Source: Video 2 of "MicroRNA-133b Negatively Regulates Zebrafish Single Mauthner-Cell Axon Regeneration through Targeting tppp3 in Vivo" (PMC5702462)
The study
The authors electroporate plasmids into one Mauthner cell (M-cell), a hindbrain neuron with a long axon running into the spinal cord, in living zebrafish larvae. They alter the level of the microRNA miR-133b in that cell and examine axon regrowth after laser cutting and, separately, mitochondria in the axon.

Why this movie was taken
It is the miR-133b overexpression example; Video S1 is the control. Plasmids were delivered at 4 days post fertilization and the anaesthetised larva was filmed at 6 days by confocal microscopy (60x water lens); no axon cut is described for this imaging. Mito-EGFP labels mitochondria; mCherry marks the cell expressing miR-133b. The file is one greyscale panel without labels, probably mito-EGFP, but the channel is not stated. Lateral view, anterior left, dorsal up, so the cell body should lie to the left. Frames are about 1.5 s apart for about 2.5 min (100 frames stated, 98 in the file). No scale bar; the imaged axon length is about 43 µm (printed as mm, probably an error).

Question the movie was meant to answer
How do mitochondria behave in the axon of an M-cell overexpressing miR-133b, compared with a control cell?

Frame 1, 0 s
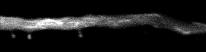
This is a stretch of one Mauthner axon in an intact spinal cord, with the cell body off to the left. In zebrafish, the M-cell triggers the fast escape turn. Its thick axon conducts spikes to the cord and drives motor circuits through short collaterals. Mitochondria supply ATP and buffer calcium along the way; from work in other neurons, kinesin carries them outward on microtubules, dynein carries them back, and many stay docked where demand is high. The experiment asks whether excess miR-133b, which represses target mRNAs, alters that traffic in an uncut axon.

The axon appears continuous, with no beading or breaks to suggest degeneration. If the signal is mito-EGFP, mitochondria are crowded here, merging into lengthwise streaks and a dense stretch in the half nearer the soma, with sparser signal farther out. A bright strand also follows the ventral edge distally. The crowding, plus some diffuse or out-of-focus signal, prevents counting individual organelles, and the close-up resolves only one oblique streak.

Three spots lie just ventral to the shaft, one joined to it by a faint stalk; they are probably mitochondria in collaterals. One frame cannot separate docked from moving mitochondria. At typical speeds, up to about 1 µm/s, a runner should shift visibly within a few frames.

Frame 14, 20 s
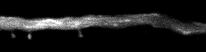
Most resolvable mitochondria appear docked over these 20 s, but one is probably already on the move. A small patch of mitochondrial signal, only just brighter than the resident pool, lies near the distal end of the imaged axon at 12-16 s. By 20 s a similar patch sits on the dorsal side just before the distal bend, about 5 µm nearer the soma if the imaged length is 43 µm. If both are the same organelle, it is travelling retrograde, as dynein would carry it. The gap between the two positions is crossed too quickly for the link to be certain.

The oblique streak in the mid-distal shaft and the dense stretch nearer the soma keep their places. The brightest part of the ventral strand at the bend creeps roughly 1 µm distally, which could be slow movement or an uneven change of focus. The rest of the fine texture in the crowded shaft changes without a consistent direction and reads as noise.

The three ventral spots hold their positions, and the recurring stalk of the most distal one supports a collateral. Mitochondria held there could supply ATP and buffer calcium near synapses, but no synapses are labelled. In other neurons, many axonal mitochondria are stationary at any moment.

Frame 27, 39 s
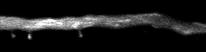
One mitochondrion is now running toward the soma through an otherwise docked population. It pauses on the dorsal side near the distal bend at 20-24 s, reaches the crest of the shaft at 27-30 s, and by 39 s passes beside the mid-distal oblique streak. That is about 11 µm in 19 s, or roughly 0.6 µm/s with pauses included, if the imaged length is 43 µm. Retrograde mitochondria in uncut Mauthner axons average about 0.5 µm/s (PMC5258718), so this one moves at a normal pace, probably on dynein. It is faint against the resident signal and is followed as a change along the shaft rather than as a separate bright body.

The mid-distal streak and the three ventral spots stay in place. Beside the base of the most distal stalked collateral, patchy signal becomes a more compact, brighter oblique patch from about 30 s, with a short-lived bright spot on the dorsal side opposite. No organelle can be followed into this patch, and the distal half of the axon brightens gradually as a whole, so residents coming into focus explain it more simply than gathering at the branch.

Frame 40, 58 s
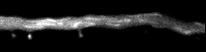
The retrograde mitochondrion keeps coming, then slows as it nears the most distal collateral. It leaves the mid-distal paired streaks behind at about 42 s and covers roughly 4 µm by 49 s. From 51 to 58 s it advances only about 2 µm, at near 0.25 µm/s, while crossing from the dorsal toward the ventral side of the shaft. At 58 s it lies a little over 2 µm distal to the collateral's base. Slowing near a branch could mean a change of microtubule track or motor, or a local calcium or docking signal; none of these is labelled.

The residents it passes stay docked: the two lengthwise strands just distal to the collateral and the paired streaks keep their places while their texture flickers. The short-lived bright spot opposite the collateral's base is gone by about 48 s, while the oblique patch at the base persists and varies only in sharpness, which fits a resident cluster at slightly changing focus. The three ventral spots also remain in place.

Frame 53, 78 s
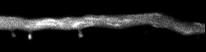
The travelling mitochondrion turns into the most distal collateral. It closes the last 2 µm to the branch base by 66-67 s, where the shaft signal beside the stalk brightens sharply. The stalk brightens next, peaking at 69 s and fading by 72 s. The tip then gains about a third in brightness between 70 and 73 s and keeps it, looking broader and rounder. This order of shaft, stalk and tip is what a mitochondrion passing about 1.5 µm down the branch would produce; a focus shift would not brighten them in sequence. In axons, microtubules usually point plus-end outward, so dynein probably brought it back along the shaft and kinesin would then have to carry it into the branch.

A fainter mitochondrion may also move in the distal shaft beyond the paired streaks, where a short segment resting until about 58 s shifts roughly 1.5-2 µm away from the soma by 67 s before fading.

The residents stay put: the dense stretch nearer the soma, the paired mid-distal streaks, the strand at the distal bend and the oblique cluster beside the branch base. The other two ventral spots also keep their positions.

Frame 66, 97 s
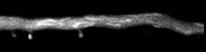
The collateral is keeping the mitochondrion that entered it. From 78 to 97 s its tip stays as bright as just after the arrival, with no second rise in the stalk that would mark an exit. The outline alternates between a teardrop and a round tip with a stalk, as slight tilt or focus change would produce, but the added signal does not leave. The newcomer has therefore probably docked, or at least paused, near the end of the branch, where it could add ATP supply and calcium buffering if there is a synapse.

The shaft is quiet again. The dense stretch nearer the soma resolves as two roughly parallel lengthwise strands whose distal ends stay put, with a fainter patch just beyond them. That patch looks compact at 87 s, diffuse at 92 s and hooked at 97 s without advancing, so its changing shape is no evidence of transport, fusion or fission. The strands are probably long mitochondria, or end-to-end rows of them, lying along the microtubules. The mid-distal paired streaks and the other ventral spots also hold position. Faint movers may still be hidden in the shaft.

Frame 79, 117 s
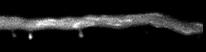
The visible residents stay docked for nearly two minutes, long enough to argue against slow, steady transport of them as well as fast runs. If the imaged length is 43 µm, even 0.05 µm/s would have carried an organelle almost 6 µm from its starting place. Yet the parallel strands nearer the soma, the cluster at the most distal collateral's base and the mid-distal paired streaks keep their positions. This fits mitochondria anchored to the cytoskeleton, although no anchor is labelled. The collateral's tip also keeps the brightness it gained at about 72 s, so the mitochondrion that ran in has probably been retained for some 45 s. Moving and docked states thus occur in the same axon, with docked ones far more common here.

Just proximal to the dense stretch, small bright specks come and go between frames without forming a clear track, so they are probably noise rather than movers.

At the middle ventral spot, the shaft's edge bulges faintly toward it in several frames, supporting a collateral with a thin, mostly unresolved neck. The spot stays bright and in place, with no visible exchange with the shaft.

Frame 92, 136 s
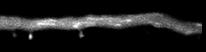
The resident mitochondria still show no net transport, and no new run along the shaft is clear from 117 to 136 s. Nearer the soma, the two lengthwise strands sometimes look joined and sometimes separate, but their distal ends stay level with each other and in place, so the changing gap is not evidence of fusion or fission. The mid-distal paired streaks also hold position. A small loop-like outline at the ventral edge before the distal bend is clearest at 123-126 s, then reads more like a streak. It is probably a resident mitochondrion, or two side by side, seen at slightly different focus.

In the most distal collateral, the tip looks lopsided from about 126 s while its stalk stays visible; this could be local wobble. The tip keeps its brightness and the stalk shows no pulse like the one that accompanied the arrival at 69 s, so the mitochondrion that entered has probably not left.

The apparent quiet has limits: signal fills the shaft to its edges, so some may be diffuse fluorophore, and a mitochondrion much fainter than the earlier runner could cross unseen.

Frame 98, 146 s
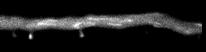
The recording ends with the residents docked and no clear new run along the shaft. The lower mid-distal streak looks longer toward the soma at 141-146 s because its fainter proximal part brightens, making the streak more even; that part was already present, and both ends stay put. This fits resident mitochondria coming into focus better than one stretching.

At the most distal collateral's base, the cluster changes from a compact ventral patch with an oblique arm to a more even slant, and a little signal appears beside the neck of the branch from about 139 s. That could be local wobble, or another mitochondrion drawing near the branch, but none is seen to enter. The collateral tip still holds the signal gained at 72 s, so the mitochondrion that ran in has probably stayed for over a minute. The other ventral spots remain in place, although the one nearest the soma has faded.

This axon thus keeps most of its visible mitochondria still while transport remains possible: one retrograde run ended in a branch. Whether miR-133b makes such runs rarer needs counts across control and overexpressing axons.

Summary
The Mauthner axon carries escape commands from the hindbrain into the spinal cord, and its mitochondria supply ATP and buffer calcium locally. In this uncut axon most visible mitochondria (if the signal is mito-EGFP) stay docked from 0 to 146 s: lengthwise strands nearer the soma, an oblique cluster at the base of the most distal collateral, and paired mid-distal streaks.

One mitochondrion does travel. It probably enters near the distal end at 12-16 s and runs toward the soma at about 0.6 µm/s until 49 s (taking the imaged length as 43 µm). It then slows, reaches the base of the most distal collateral at 66-67 s and turns in. The stalk brightens at 69 s; the tip gains about a third by 73 s and keeps it to the end. A fainter segment farther out may shift 1.5-2 µm distally at 58-67 s.

Slower changes are probably not traffic: the somal stretch dims while the distal half brightens, as gradual tilt or focus change would cause.

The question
Partly. In this axon, said to overexpress miR-133b, movement is sparse but not absent: one clear retrograde run (12-72 s), one doubtful slow shift and no clear anterograde run. In the control movie, examined the same way, several mitochondria run distally at about 0.5-0.6 µm/s (same scale assumed), and fainter tracks go both ways. In uncut Mauthner axons, about 15-23% of mitochondria move in such recordings, mostly anterograde, at 0.45-0.55 µm/s (PMC5258718). The pair therefore fits fewer mitochondria moving, with the speed of the one runner unchanged, as expected if miR-133b suppresses transport. One axon each cannot show it. Dim movers may be missed, and the two segments may differ in position or expression. Moving fraction, speed and direction must be compared across many axons.

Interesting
1. A retrograde mitochondrion leaves the shaft for a collateral (66-73 s) and stays over a minute. The branch may capture passing mitochondria to supply its synapses; in mouse cortical neurons, mitochondria recruited to synaptic boutons stabilise branches (PMC10958033). I am confident of the entry, less of capture. Test by photoconverting single mitochondria, with a presynaptic marker and calcium imaging, and by disrupting syntaphilin-type anchors.

2. The runner slows to about 0.25 µm/s over the last 4 µm before the branch (51-67 s). It may be changing track or motor, from dynein to kinesin. My confidence is moderate for the slowing, low for the cause. Test with faster imaging, microtubule plus-end (EB3) comets in collaterals and motor inhibition.

3. No clear anterograde run appears here, whereas distal-going runs dominate the control movie. Overexpressed miR-133b might reduce outward, kinesin-driven supply more than return. My confidence is low with one axon each. Test by scoring direction blind across axons, and by restoring miR-133b targets.

